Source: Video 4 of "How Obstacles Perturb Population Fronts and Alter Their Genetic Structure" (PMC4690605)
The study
The authors combine experiments (phage T7 on printed E. coli lawns, and E. coli colonies on agar), theory and simulations to study how isolated obstacles affect an advancing population front and its genetic make-up.

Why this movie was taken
It is the bacterial experiment with labelled genotypes. Three E. coli DH5α strains carrying plasmids for CFP, venus YFP or mCherry (presumably shown blue, yellow and red) were mixed 1:1:1 and inoculated as a straight line, using a membrane with a linear edge, on 2xYT agar at 37 °C. The colours serve as labels for genotypes treated as selectively neutral. The obstacle is a circular, silicone-treated impermeable patch (2.0 to 3.5 mm across in these experiments) in a membrane buried under a thin top agar layer, which reduces nutrients above it; the dark disc is presumably this patch. Stereomicroscope, three fluorescence channels merged, single panel. 13 frames, labelled 1 to 13 days, about one per day. Scale bar 1000 µm.

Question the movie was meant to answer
How does a nutrient-poor region affect the shape of the colony front and the distribution of the three strains?

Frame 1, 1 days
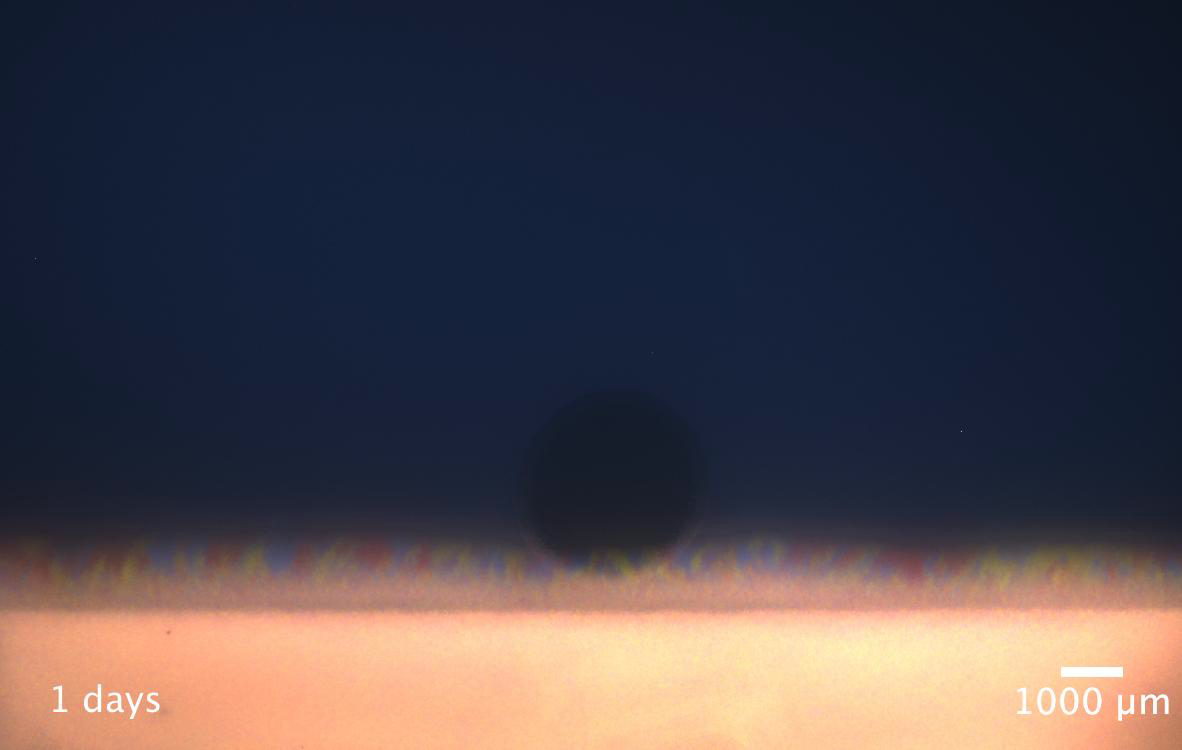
The system is a colony of non-motile-like *E. coli* DH5α expanding over agar. Three strains, marked by CFP, venus YFP or mCherry, compete for space but are treated as equally fit. In such colonies generally, growth is concentrated in a rim where nutrients still diffuse in, and dividing cells push the edge outward. Few cells at that rim leave descendants in the new territory, so chance losses turn a mixture into single-strain sectors. The buried impermeable patch, presumably the dark disc about 2.9 mm across, should starve the cells above it of nutrients from the agar below. The experiment asks whether this local slowdown bends the front and decides which lineages get ahead.

By day 1 the population has grown roughly 1 mm beyond the straight bright edge, probably the inoculating membrane. The three labels blend near that edge, where the strains are still mixed, but resolve at the front into many narrow patches, so drift has already begun to separate them. All three strains still share the frontier. The front is nearly straight except where it meets the near side of the disc; there it lags by a few hundred micrometres, a first sign that growth slows over the patch. The flanks remain level with the rest of the front.

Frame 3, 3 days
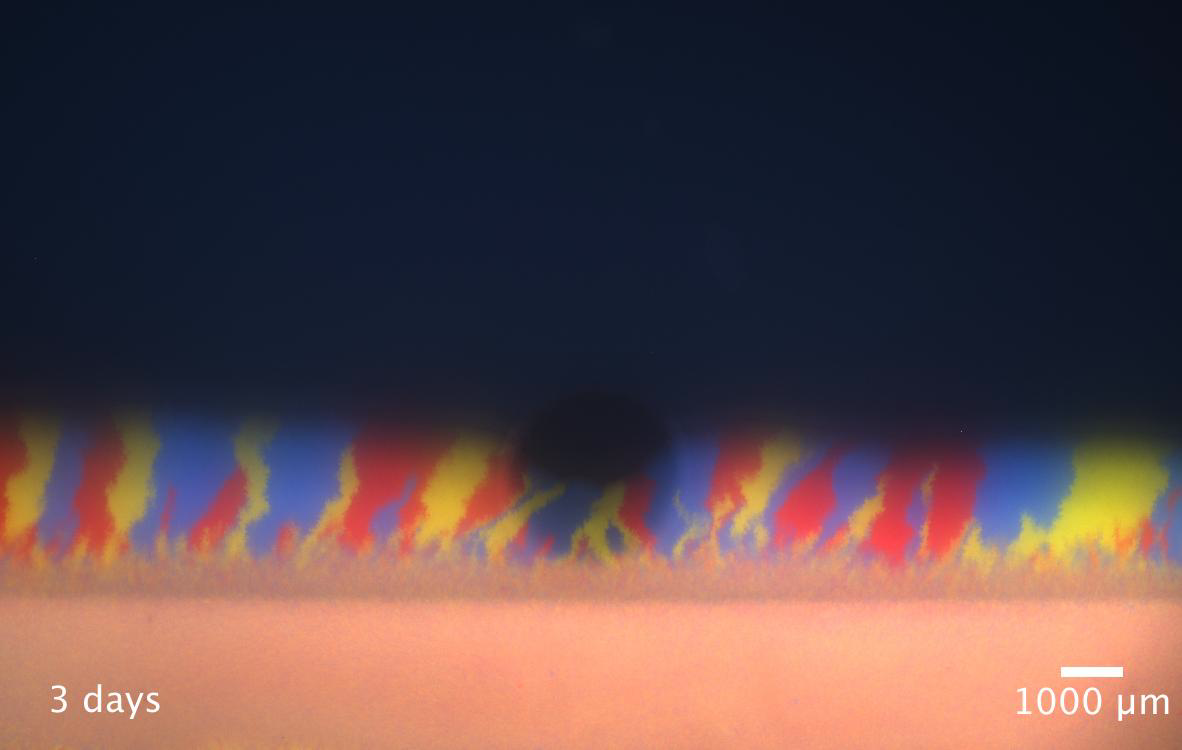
The front keeps advancing while the patch holds back the cells above it. Beside the disc the colony gained about 0.7 to 0.8 mm per day, and up to 0.9 far to the left; over the disc it gained only about 0.3 mm per day, so the lag has grown from a few hundred micrometres to nearly 1 mm. CFP, YFP and mCherry cells have all entered the patch, so it slows growth without blocking it, probably because only the thin top agar feeds them. Their dimmer signal may mean a thinner layer, or just the dark patch beneath.

The front has sorted into sectors, often 0.5 to 1 mm wide. Several lineages have lost the edge, including a YFP sliver enclosed by mCherry on the right flank. The pattern laid down by day 2 persists behind the front, as expected if growth there is slight. Boundaries are jagged, as rod-shaped cells produce in other *E. coli* colonies, and mostly lean to the right on both flanks, so this tilt is probably colony-wide rather than caused by the obstacle. DH5α colonies elsewhere twist clockwise seen from above (PMC8561393), which would give this lean if the view is from the top.

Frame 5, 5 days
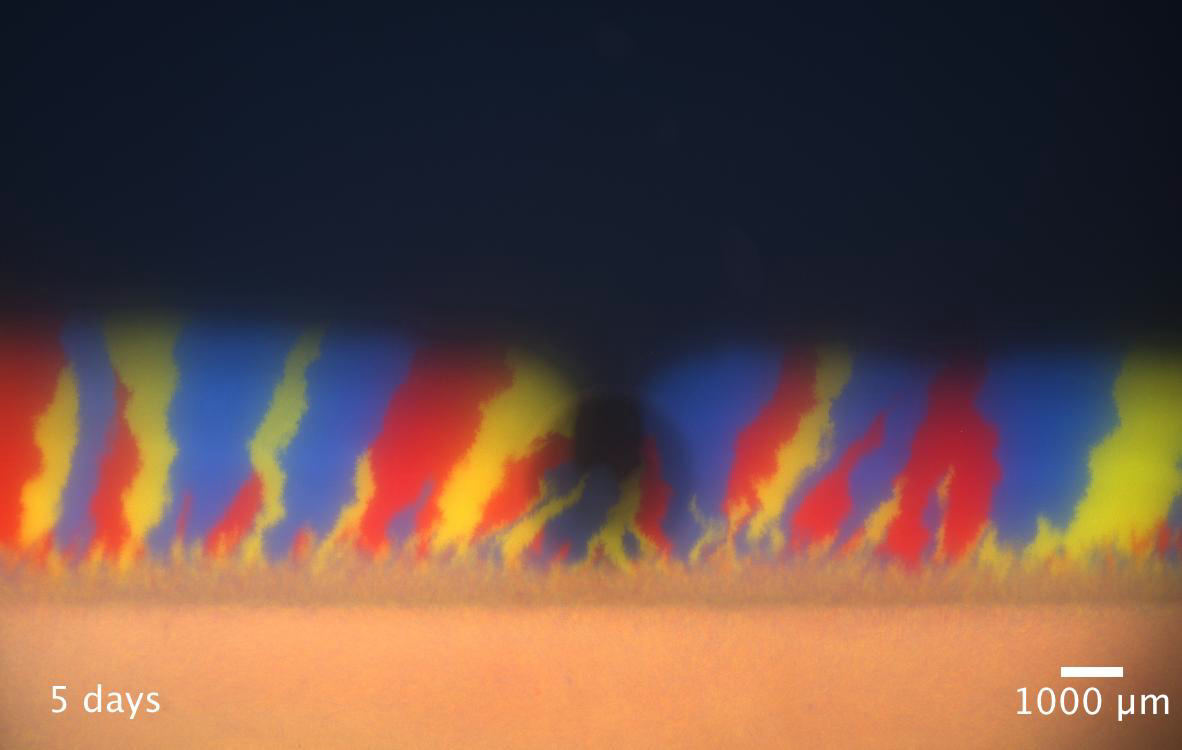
The colony has outflanked the nutrient-poor patch and begun to wrap around it. Beside the patch the front still advances about 0.7 to 0.8 mm per day and now lies up to 1 mm beyond the far edge; over the patch's middle it has gained only a few hundred micrometres, leaving a deep notch. Much of the newly covered patch was filled from its sides, probably because a front at an edge expands sideways as well as forward into free, better-fed agar.

This changes which lineages inherit the space behind. YFP cells on the left and CFP cells on the right, which skirted the patch, now curve inward from both sides, their fronts roughly 1 mm apart. The mCherry sector between that YFP sector and the patch has been cut off, so lineages slowed there are losing access to the frontier.

Lineages are also lost away from the patch: YFP and mCherry slivers on the far left and an mCherry sector on the right flank. mCherry's share of the visible frontier has halved since day 3, from about a third to a sixth, mostly to CFP. Drift contributes, but these plasmid strains were later found not to be equal: mCherry colonies expanded about 6 to 9% more slowly (PMC5728587), so selection probably helps.

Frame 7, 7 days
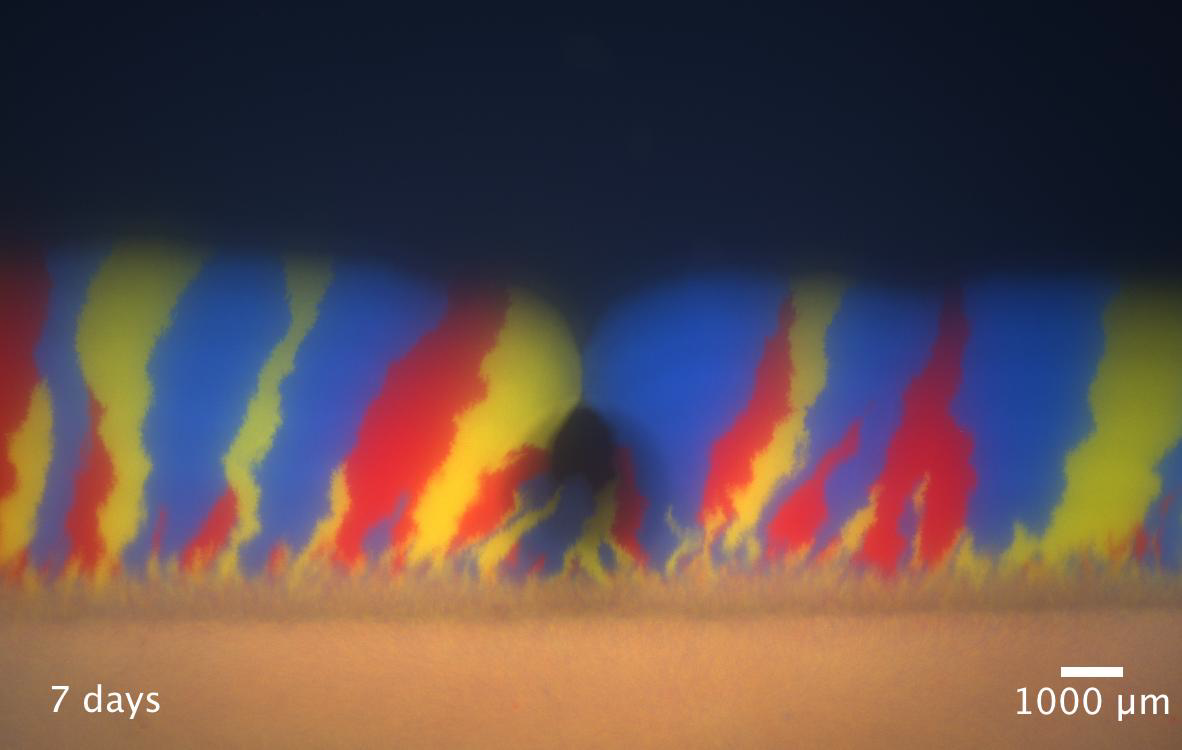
The two flanking populations have met behind the patch and sealed it off from the frontier. YFP cells from the left and CFP cells from the right nearly touched by day 6, and by day 7 they share a border running up from the patch. This border is smoother than the jagged ones elsewhere, probably because it forms as two separate fronts collide, rather than by competition among neighbours within one front.

The CFP, YFP and mCherry lineages over the patch barely advanced. They now sit around an enclosed dark pocket about 1 mm wide, which looks empty or very thinly colonised. Scarce nutrients below, and depletion by the surrounding colony, probably keep it from filling.

The front still carries a cusp where the two sides join. It should become shallower if both keep expanding outward at equal speed. The CFP sector has gained the most frontier there, while its neighbouring mCherry sector and the one farther right are narrowing towards loss.

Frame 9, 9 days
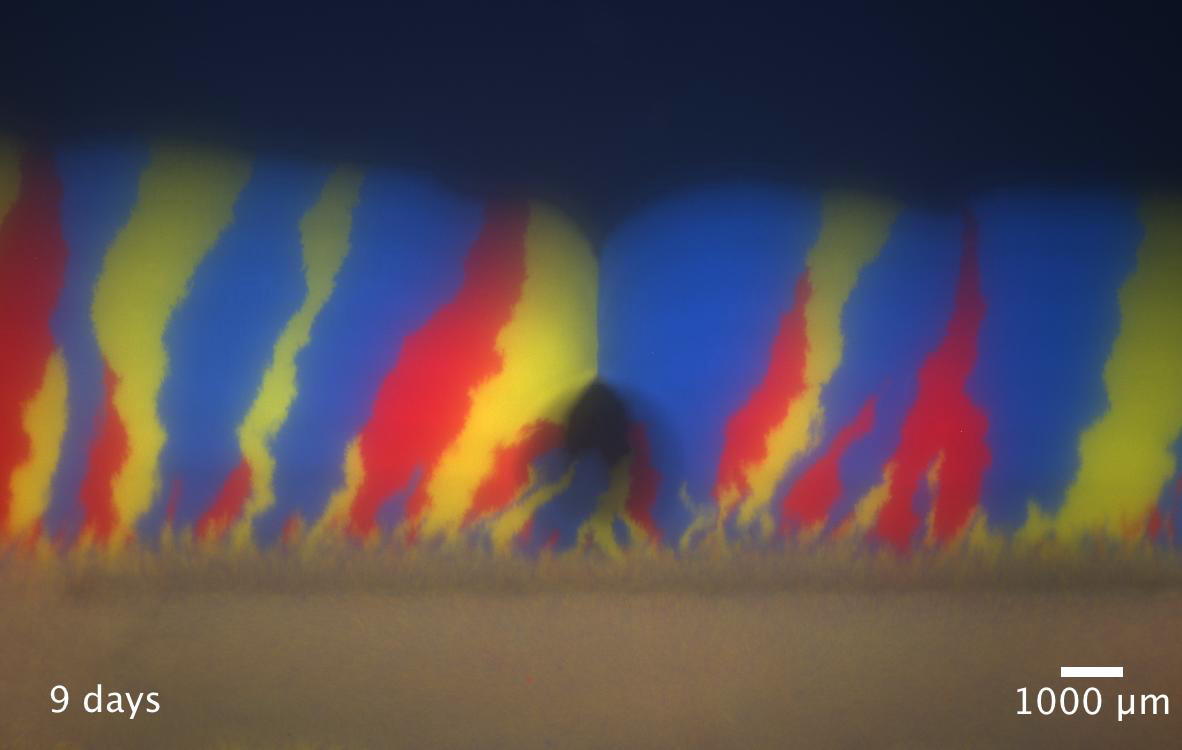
The notch behind the patch is being carried forward more than it is healing. The YFP–CFP meeting point gained about 1.0 to 1.1 mm in two days, hardly more than the 0.9 mm of the CFP crest beside it and within the 0.8 to 1.3 mm range along the front. The cusp still lies about 1.1 to 1.2 mm behind that crest, at most 0.1 to 0.2 mm shallower than at day 7. Fronts that expand locally outward at one speed should close faster, because converging slopes carry their junction ahead, so cells in the cleft are probably growing more slowly, perhaps short of nutrients already drawn down on both sides. The whole front has slowed to about 0.4 to 0.6 mm per day, perhaps as nutrients run down or the agar dries.

The YFP–CFP border has lengthened to about 2 mm and stays straight, as expected when converging fronts pin it between them and suppress its wandering. The enclosed pocket did not fill.

The mCherry sector beside the broad CFP sector has lost the edge, so CFP now borders YFP there. The mCherry sector farther right has thinned to a sliver at the side of a slight dent. mCherry now holds only about 4% of the visible frontier, which fits its slower expansion measured elsewhere (PMC5728587) better than drift alone.

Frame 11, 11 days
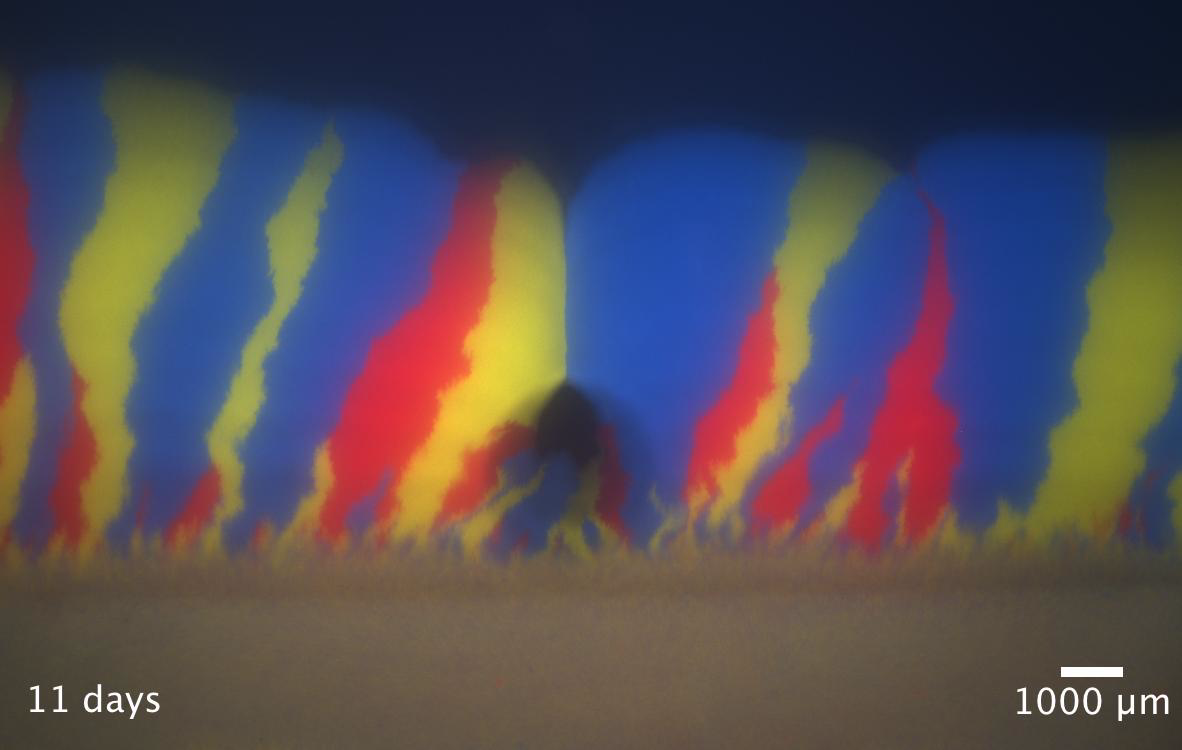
The cleft is now deepening slightly rather than closing. The YFP–CFP junction gained about 0.7 to 0.8 mm in two days, less than the 0.9 mm of the neighbouring CFP crest, so the cusp lies about 1.3 to 1.5 mm behind that crest. Cells in the cleft probably share nutrients already drained by colony on both sides, which could more than offset the geometric advantage of converging slopes. The border still lengthened smoothly, to nearly 3 mm, and the pocket stayed dark.

Two other dents have sharpened, both with mCherry cells beside them: left of the YFP sector that flanks the notch, where mCherry lags behind CFP, and at the sliver on the right. A slower-growing mCherry strain would produce this and fits measurements elsewhere (PMC5728587), but the right-hand dent also holds a CFP wedge beside the sliver, so local nutrient shortage or drying may contribute. That CFP wedge is being pinched between YFP and the sliver, so front shape itself now removes lineages. On the far left, a narrow YFP sector has tapered almost to loss between CFP neighbours, while the broader YFP sector widened.

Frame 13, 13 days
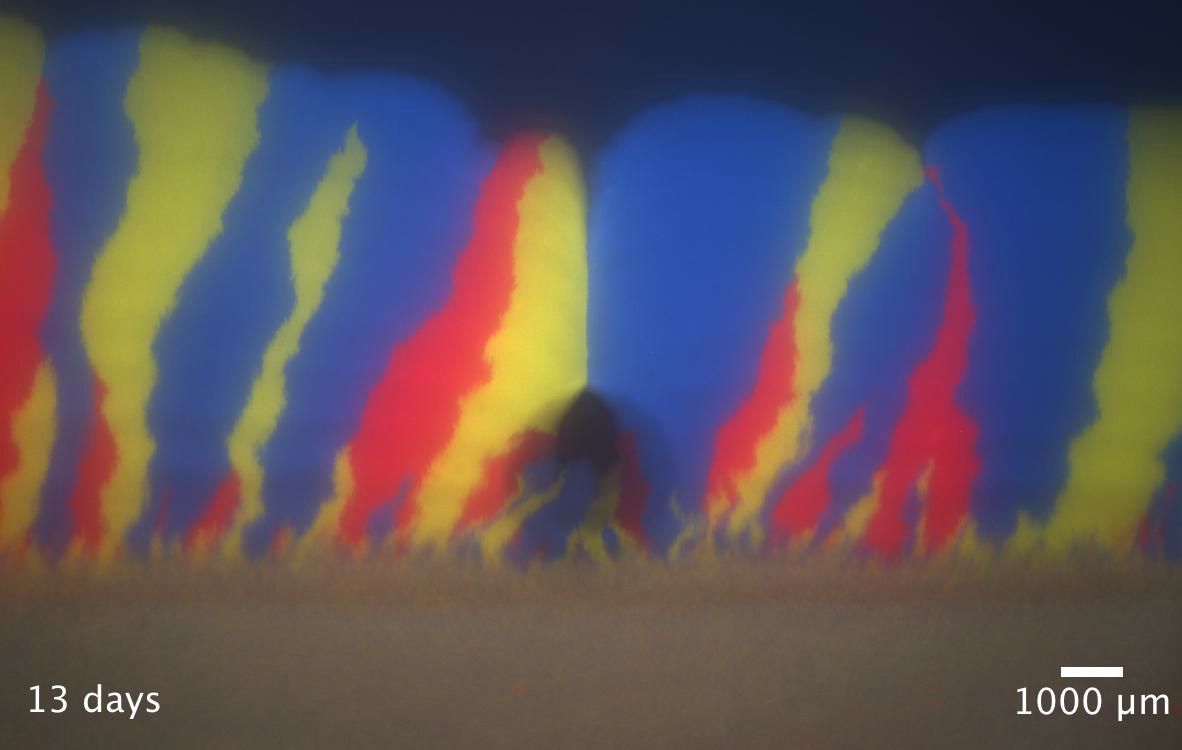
The colony is slowing and its front is becoming lobed, so the scar of the obstacle persists long after the patch was sealed off. The CFP crest gained only about 0.6 mm in two days and the YFP front on the left about 0.8 mm, half the early rate or less, probably from nutrient depletion or drying. The YFP–CFP junction also gained about 0.6 mm, so the cleft has kept pace without healing and still lies about 1.3 to 1.5 mm behind the CFP crest. Its border, now nearly 3.5 mm long, stayed straight. Cells inside it are probably slowed by competition for nutrients with both lobes.

Lineages in or beside dents keep losing ground. At the right-hand dent, YFP now meets the far CFP sector, sealing the CFP wedge and mCherry sliver behind them. The YFP sector that inherited the left side of the cleft has itself narrowed, from about 1 mm of front at day 11 to about 0.7 mm, between the cleft and its mCherry neighbour. On the left, the tapered YFP sector is buried behind CFP, and mCherry at the far left has closed to a point. mCherry's one substantial frontier foothold is beside the cleft. Its known slower growth (PMC5728587) fits this near-loss, but YFP and CFP losses show that chance and front shape matter too.

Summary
The *E. coli* colony spreads as cells near its edge grow and push outward, while the older pattern behind barely changes. By day 1 the initially mixed CFP, YFP and mCherry strains were resolving into small patches, and by day 3 into sectors, as few edge cells left descendants in new territory. The open front first advanced about 0.7 to 0.9 mm per day. Over the patch, probably fed only through thin top agar, it lagged by nearly 1 mm at day 3. By day 5 the flanks had passed the patch, and YFP and CFP cells curved in behind it. They nearly touched at day 6 and shared a border by day 7, enclosing the slowed lineages and a dark pocket. From then on the junction moved forward at nearly the speed of its neighbours: the cleft was at most slightly shallower at day 9, slightly deeper at day 11, and still about 1.3 to 1.5 mm behind the CFP crest at day 13. Expansion had by then fallen to half its early rate or less, probably from nutrient depletion or drying, and the front was lobed. mCherry's share of the visible frontier fell from about 40% at day 2 to about 4% by day 9, while CFP rose to over 70%.

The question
The movie answers the front-shape part clearly and the genetic part partly. The nutrient-poor patch delays the front locally, the flanks go around it, and their meeting leaves a cusp (days 3, 5 and 7). Lineages over the patch lose the frontier, while the YFP and CFP sectors that skirted its sides inherit the space behind. Their shared border is straighter than ordinary sector borders and stays so (days 7 to 13), consistent with the cusp pinning it. The paper's simulation of neutral genotypes around a disc (S5 Video) shows the same inheritance and a border behind the disc. Position relative to the patch therefore helps decide which lineages get ahead. One colony without an obstacle-free control cannot show how often this happens, and the mCherry loss is probably not neutral: these strains were later measured, and mCherry colonies expanded about 6 to 9% more slowly than CFP or YFP (PMC5728587).

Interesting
1. The cleft persists. In the neutral simulation the dent shrinks to about a tenth to a fifth of the disc's width once the front is one to two disc widths beyond it; here it stays close to half a width behind the CFP crest. The two lobes may starve cells between them. The persistence is clear, but the cause is uncertain. Richer or thicker agar, or measured nutrient levels, would test it.

2. mCherry nearly vanishes from the front, and its cells often sit beside dents: left of the YFP sector flanking the cleft and at the right-hand sliver. The known speed deficit makes a growth cost likely, and moving the plasmids into fresh cells gave the same mCherry decline (PMC5728587). It does not explain everything, since YFP and CFP lineages were also lost and the right-hand dent holds a CFP wedge too. My confidence is moderate. Repeating the experiment with equally fast labels would separate the patch's effect from selection.

3. Many early sector borders lean to the right on both flanks of the patch. DH5α colonies elsewhere twist clockwise seen from above (PMC8561393), which would give this lean if the view is from the top. A moisture or nutrient gradient could also tilt growth; the left front did end up further ahead. Rotating the inoculation line on the plate, and checking circular colonies from the same plates, would separate these.

